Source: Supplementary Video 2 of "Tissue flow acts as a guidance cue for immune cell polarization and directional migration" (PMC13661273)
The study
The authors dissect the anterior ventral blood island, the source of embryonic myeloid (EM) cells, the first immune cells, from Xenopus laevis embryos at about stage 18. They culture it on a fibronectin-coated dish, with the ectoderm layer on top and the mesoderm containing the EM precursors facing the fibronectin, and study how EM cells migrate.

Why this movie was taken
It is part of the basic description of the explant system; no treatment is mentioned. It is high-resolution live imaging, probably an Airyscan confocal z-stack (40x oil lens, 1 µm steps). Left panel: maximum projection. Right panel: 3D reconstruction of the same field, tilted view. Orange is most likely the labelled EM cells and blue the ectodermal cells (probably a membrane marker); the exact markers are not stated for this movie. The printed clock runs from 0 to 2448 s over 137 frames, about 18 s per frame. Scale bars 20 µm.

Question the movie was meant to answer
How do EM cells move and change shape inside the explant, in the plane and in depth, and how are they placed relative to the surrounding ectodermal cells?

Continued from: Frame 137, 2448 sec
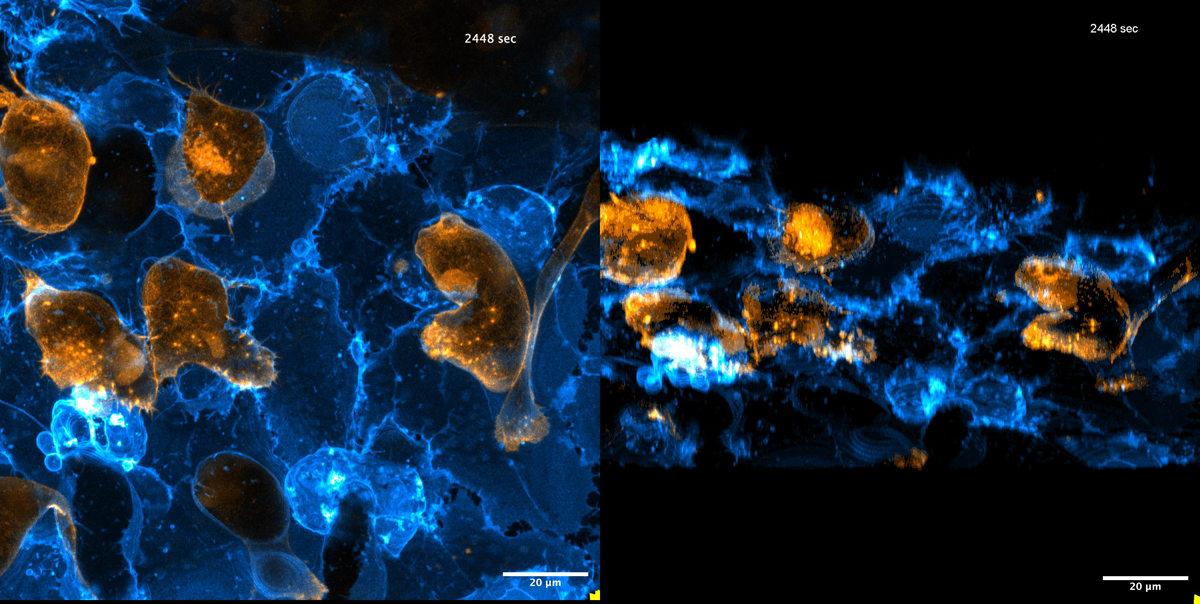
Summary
Embryonic myeloid (EM) cells move by extending several competing protrusions, then releasing or withdrawing some so that body and nucleus follow another. Actin assembly at fronts and actomyosin contraction at rears probably drive this, though neither was imaged. At 0–108 s, the central cell loses its tethers while its feet advance; by 252 s its nucleus has moved about 18 µm further into one arm. By 432 s, the strap-shaped cell has pulled its rear forward by more than 25 µm, but abandons its fan beyond a narrow neck by 576 s. The rounded EM cell pours through a neck at about 594–792 s. From 1116 to 1638 s it crosses from one gap in the ectoderm to the next as a continuous oval, with ectodermal membrane spanning its middle. Fronts often reverse: the strap-shaped cell repeatedly switches feet around a blebbing ectodermal cell, while the branched cell squeezes its nucleus into its upper arm (about 900–1116 s) yet keeps reusing lower arms. The central cell's long arms recoil at 990–1044 s and after 1584 s, as expected when adhesions fail under tension. From 2034 to 2448 s, the recent arrival completes the clearest sequence: front spreading, filling of the neck, nuclear passage, rear retraction.

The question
Partly. In the plane, the answer is clear: EM cells alternate between branched, elongated and rounded shapes, extend spiky or ruffled fronts, pass narrow necks and translocate by rear retraction (0–432, 594–792 and 2034–2448 s). In depth, many EM cells are partly stacked with ectoderm: both labels coincide over parts of them, while other parts fill ectoderm-free gaps. For the rounded cell the overlap rises from about 30% (990 s) to 70% (1260–1530 s) and falls below 50% (1638 s), so it slides across an ectodermal sheet between two gaps. The tilted view agrees, with bodies and feet at different levels (864, 2178 and 2358 s). It does not show reliably whether an EM cell passes over or under its neighbour, or how far it moves vertically. Contact with fibronectin is not visible, and projection overlap can mimic touching. Orthogonal sections would settle this.

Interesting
First, some fronts beyond narrow necks failed when the nucleus stayed behind (504–576 and 1638–1872 s), whereas a widened neck preceded nuclear passage (2178–2268 s). The nucleus may gate route choice; leukocytes elsewhere use a forward nucleus to gauge pores [PMC12307229]. It is no absolute bar, because the branched cell's nucleus became two-lobed and stretched to 19 µm as it entered a slender arm (954–1116 s). Confidence is moderate. Microchannels of graded width, with nuclear stiffness altered, would test this.

Second, the pale envelopes and granular 'cores' of some EM cells are not separate structures or waists: both carry EM label, and only the envelope also carries ectodermal signal (1116–1638 s; upper cell, 1764–2448 s). Confidence is high. Whether ectoderm is pushed aside, or actively closes over the EM cell, remains open. Orthogonal views with the ectoderm's actin or adhesion altered would decide.

Third, EM cells repeatedly spread around or over the blebbing ectodermal cell without visible uptake (0–2448 s). They may be inspecting a damaged cell, or simply crossing an obstacle. Confidence in an immune response is low. Laser-wounding single ectodermal cells, with death and phagocytosis reporters, would distinguish these.

